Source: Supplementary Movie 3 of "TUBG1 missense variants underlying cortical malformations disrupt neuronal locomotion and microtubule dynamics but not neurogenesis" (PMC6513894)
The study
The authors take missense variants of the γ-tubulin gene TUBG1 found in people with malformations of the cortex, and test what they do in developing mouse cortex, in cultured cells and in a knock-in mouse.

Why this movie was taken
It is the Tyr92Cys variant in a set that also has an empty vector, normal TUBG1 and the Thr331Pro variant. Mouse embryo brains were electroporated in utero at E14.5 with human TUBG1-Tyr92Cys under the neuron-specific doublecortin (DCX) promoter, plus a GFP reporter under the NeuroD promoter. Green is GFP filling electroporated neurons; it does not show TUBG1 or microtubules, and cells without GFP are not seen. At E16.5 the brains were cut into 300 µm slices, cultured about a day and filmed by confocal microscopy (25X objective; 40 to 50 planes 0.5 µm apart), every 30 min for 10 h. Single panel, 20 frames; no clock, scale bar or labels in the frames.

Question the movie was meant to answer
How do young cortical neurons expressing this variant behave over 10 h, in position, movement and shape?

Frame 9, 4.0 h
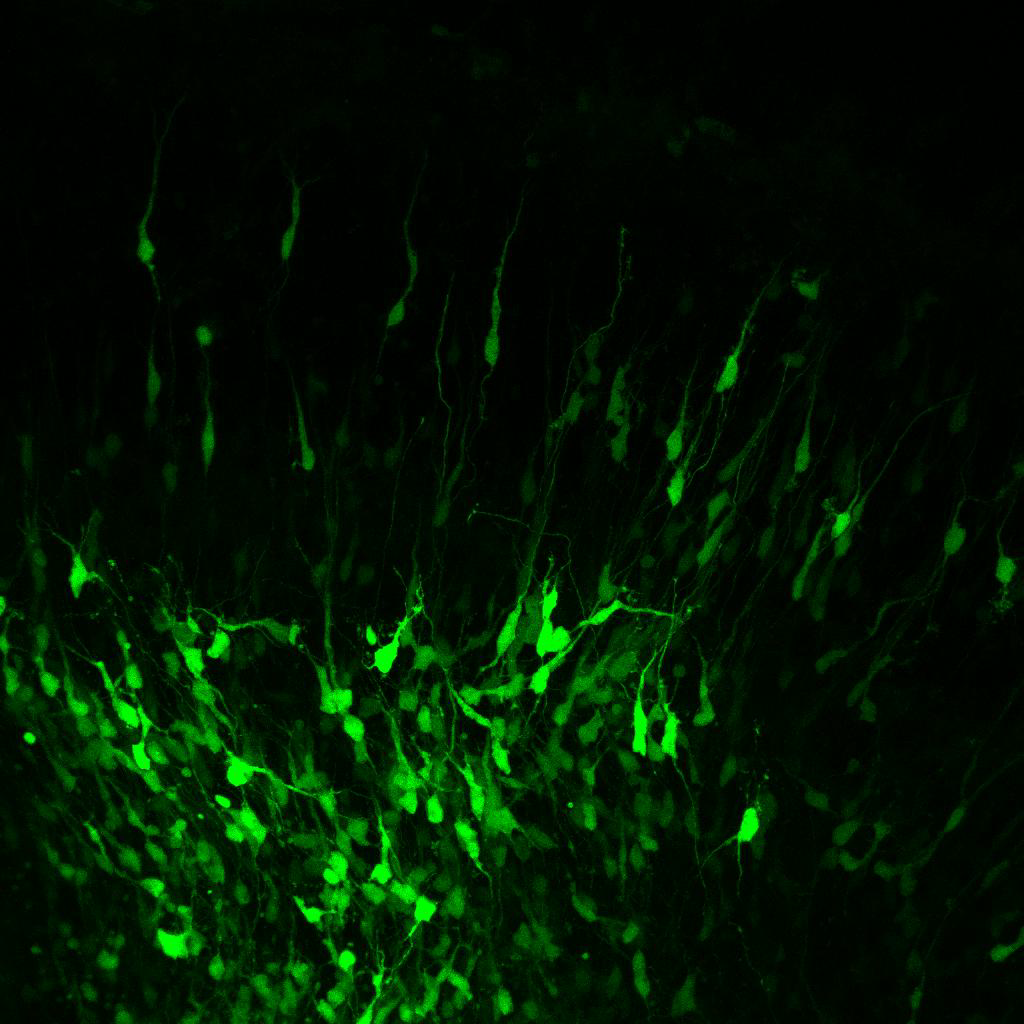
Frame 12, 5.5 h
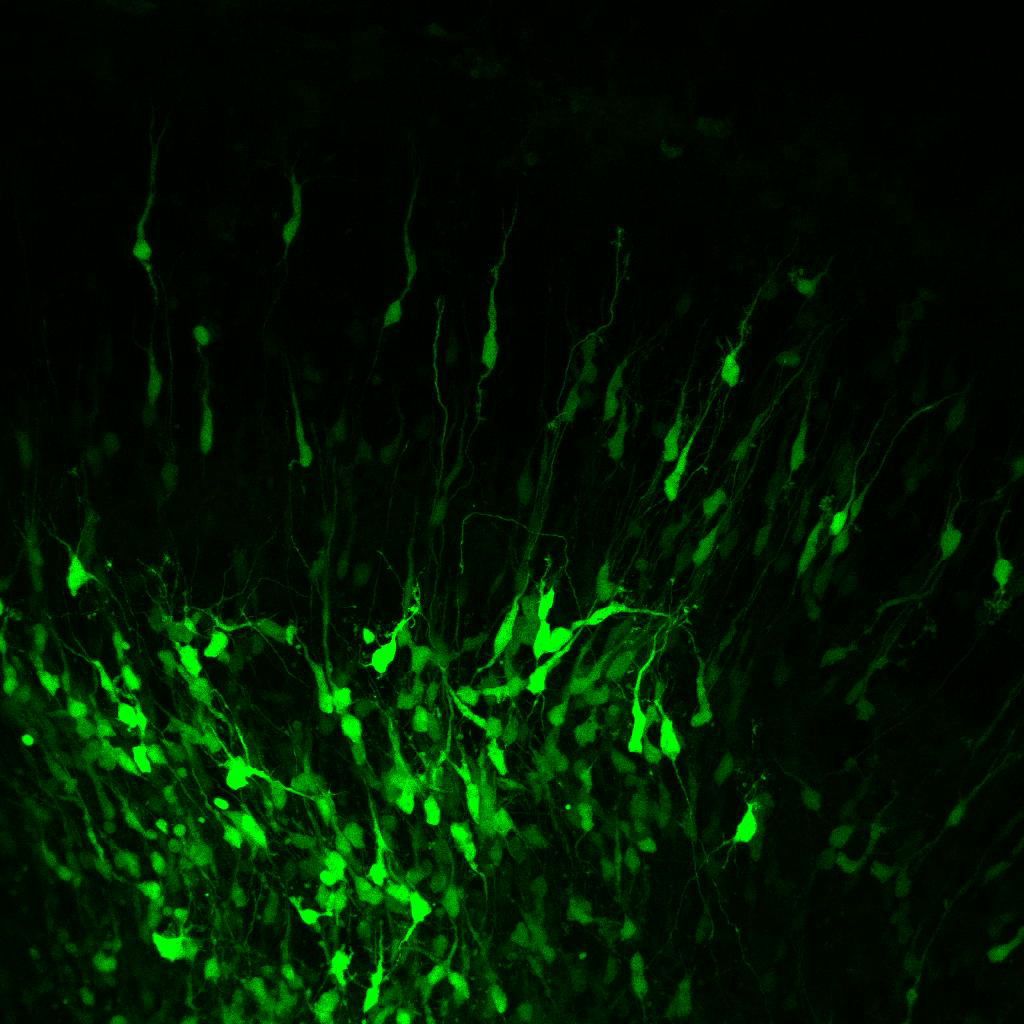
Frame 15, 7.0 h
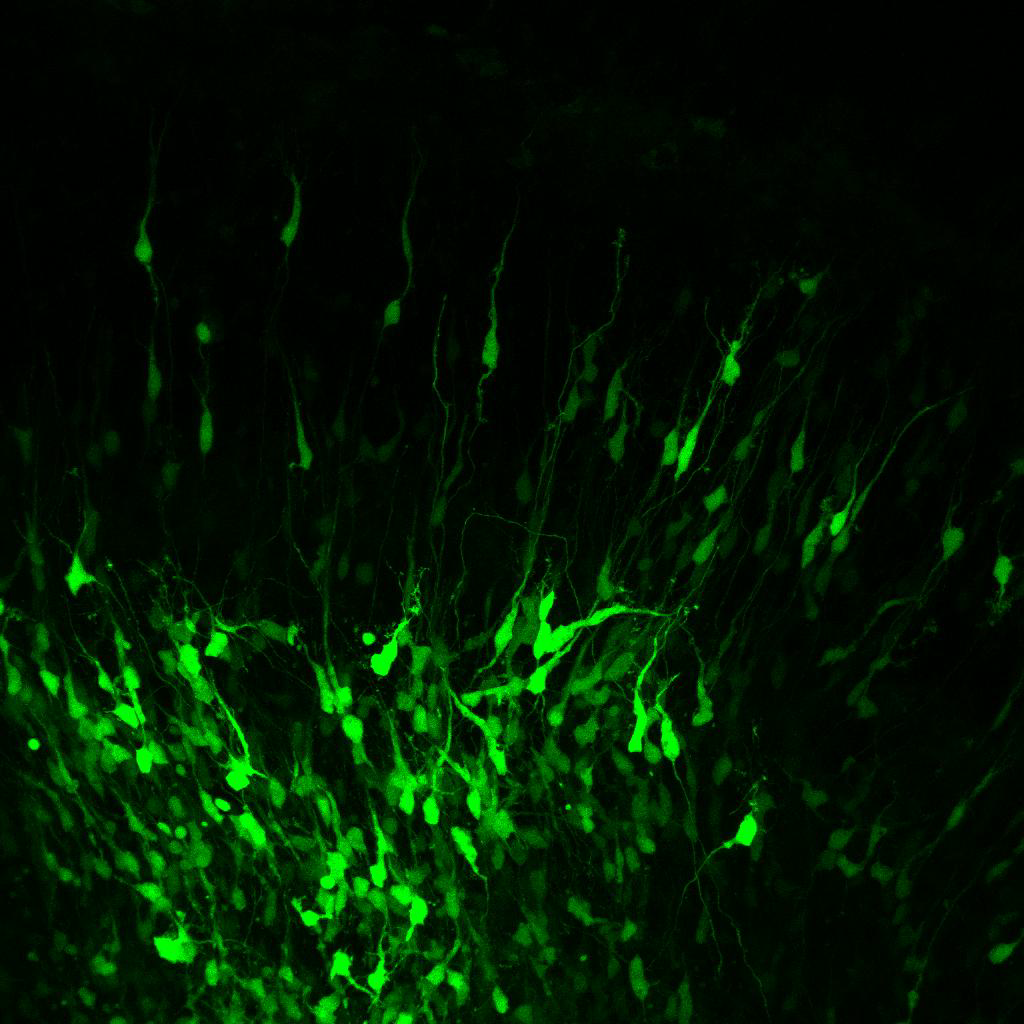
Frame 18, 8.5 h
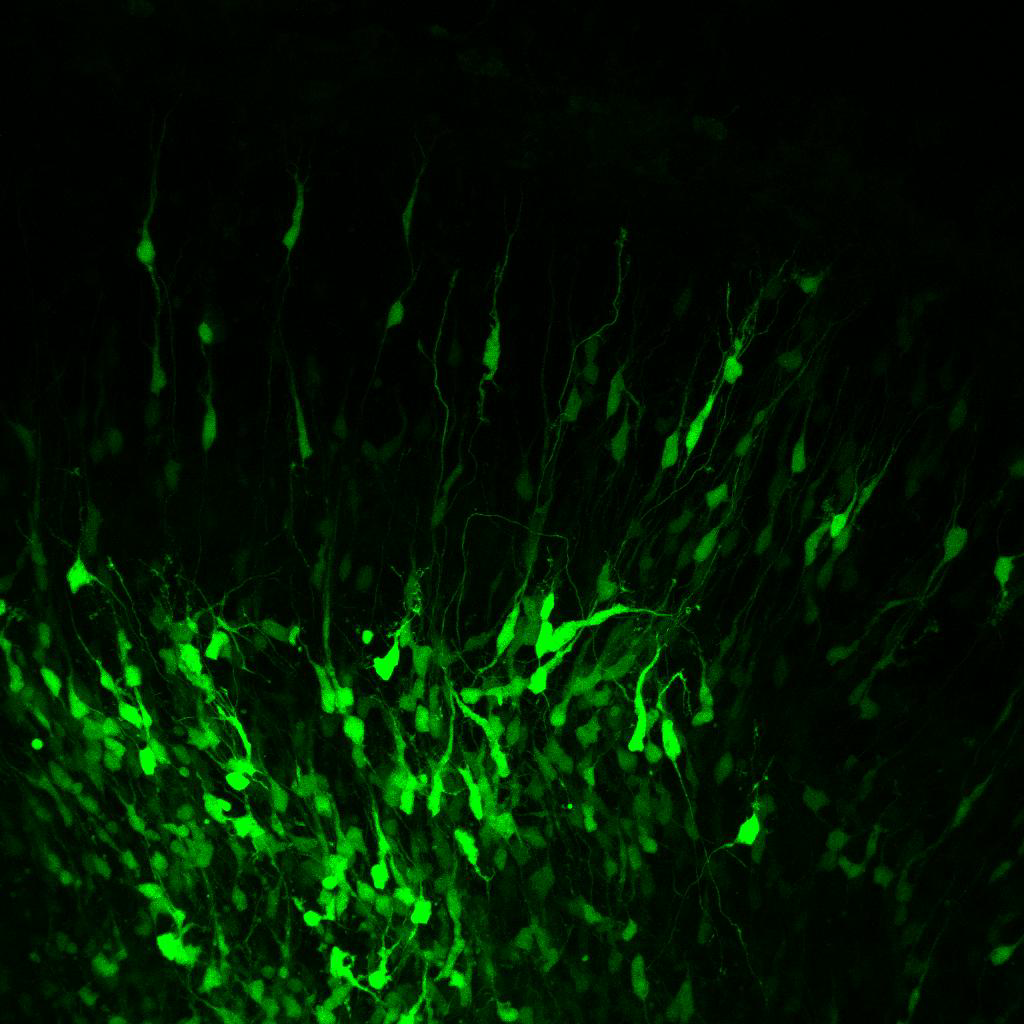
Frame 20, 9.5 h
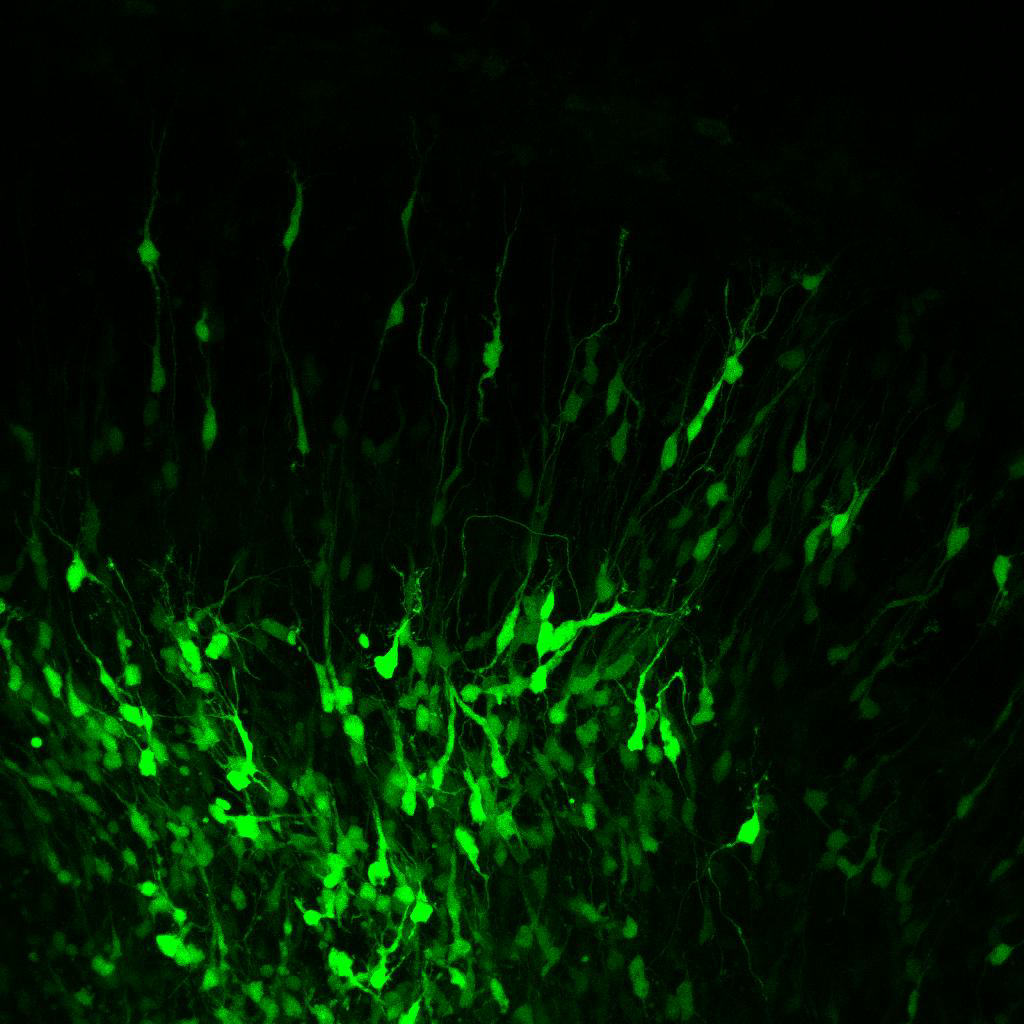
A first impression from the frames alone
A spindle-shaped swelling travels pia-ward while the soma behind it stays put. As recorded in the notes, the swelling moves more than a soma length between about 5.5 and 8.5 h, leaving only a thin strand behind. Known: a cytoplasmic dilation normally enters the leading process before the nucleus follows. Inference: if it belongs to the stationary cell, this would be a direct view of dilation advance uncoupled from the nucleus, the kind of fault expected if the variant disturbs microtubule coupling. A second, dimmer neuron on the same path is about equally likely.

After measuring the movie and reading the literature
One neuron overtakes its stalled neighbour
The "swelling" that seems to leave its cell body behind is a complete second neuron: it sits below the stalled cell at the start of the film, then slides past it in the ordinary way, and the authors appear to have tracked it themselves.

What cannot be tested comes first: the film has no nuclear label and is flattened in depth, so positions of nuclei are inferred. The verdict rests on one event, one moving body beside one still soma.

The reader saw a spindle of GFP move toward the brain surface while a cell body behind it stayed still, and asked whether a neuron expressing the Tyr92Cys variant had sent its cytoplasmic dilation ahead without its nucleus. The movement is real. The relationship between the two bodies is not.

In the cortical plate two bright somata lie on almost the same radial line from the first frame. The upper one keeps its place throughout. The lower one is the "swelling". In all nine frames up to 4 h it sits 36-45 pixels below its neighbour, on the trailing side, separated by a nearly black gap, and is of similar size. From about 4 h its leading process thickens to the right of the neighbour; between about 5.5 and 8 h it elongates, slides past and ends ahead of the stalled soma. Its first site empties by 6.5 h, leaving a thin trailing strand. The same emptying test detects an obvious mover in the empty-vector film. A reader who starts at 5.5 h, when the two overlap in projection, would see one soma with a part emerging. The opening frames settle it.

The mover's front starts forward about 1.5-2 h before its rear, whose edge then covers roughly 29 µm. Near the end a new bulge forms ahead while the rear is still advancing. Dilation followed by nuclear movement is the known order, and one empty-vector neuron also holds a swelling ahead of its soma before shifting. Two measurements sit less easily with a plain reading: the mover's projected area grows by more than half as it elongates, though its neighbour does not shrink, and it waits over 5 h before moving. The wait agrees in direction with the pausing the paper reports, but one cell cannot test that.

The authors used this field in Fig. 3a. A red path there maps to this mover's start and end within hand-reading error, so they appear to have counted it among the roughly one fifth of Tyr92Cys neurons that migrate. Figure 5 repeats the same kind of measures in knock-in slices. A stalled cell beside a moving one illustrates the published result and adds nothing to it.

The uncoupling reading is not supported. The last bulge might have become unusually long had filming continued; nothing here tests that.

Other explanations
1. Dilation of the stationary cell uncoupled from its nucleus (about 1%). For: the bodies lie side by side or merge in projection around frames 12-16. Against: the spindle starts on the trailing side of that soma as a full-size body with a dark gap in 9 of 9 early frames.
2. The mover left its own nucleus at its start site (<1%). Against: that site drops to 18-25 and only a thin strand remains.
3. The late front bulge (frames 16-20) is an abnormally long dilation in the mover (about 2%, 1 cell). For: soma and bulge, about 30 px (~13 µm) apart, are both still there when the film ends. Against: the rear is still advancing (72 to 85 px, frames 17-20), and 1 empty-vector cell also holds a swelling ahead for hours before its soma shifts at frames 13-14.
4. Drift, focus or splicing artefact (<1%). Against: neighbouring cells are static and drift is a few px.

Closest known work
PMC6513894 (source, opened): same movie and apparently the same cell, drawn as a locomotory path; nothing of substance is left as new.
PMC5532600 (opened, passages): review of dilation formation, then nuclear elongation, then nuclear movement in locomoting cortical neurons. Same: the order of shape changes inferred in the mover. Differs: no TUBG1 variant.
PMC4920171 (opened, passages): live imaging in which the centrosome enters the swelling before the nucleus, and both stop under DN-cadherin. Same: the normal sequence. Differs: this mover does not stop.
PMC3127822 (seen in search, not opened): migration defects in the Loa dynein mutant mouse.

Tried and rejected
Overlay of the cortical plate for another candidate: this is the clearest displacement beyond a soma length in frames 11-18 that fits the description. Drift and repeated frames: rejected. Residual body at the start site: none. Vacated-site test on two empty-vector cells: A falls from 247 to 10-27; B falls from 248 to 55-93, an incomplete fall because a trailing process or neighbour remains. Control kymographs include neighbouring cells and the late part of A follows other signal, so they are qualitative only. Measured against a wholly ordinary reading: the mover's rear stays put for about 5.5 h, longer than the Tyr92Cys group mean pause time of about 107 min (Fig. 3e). That agrees in direction with the reported extra pausing, but one cell cannot test it.

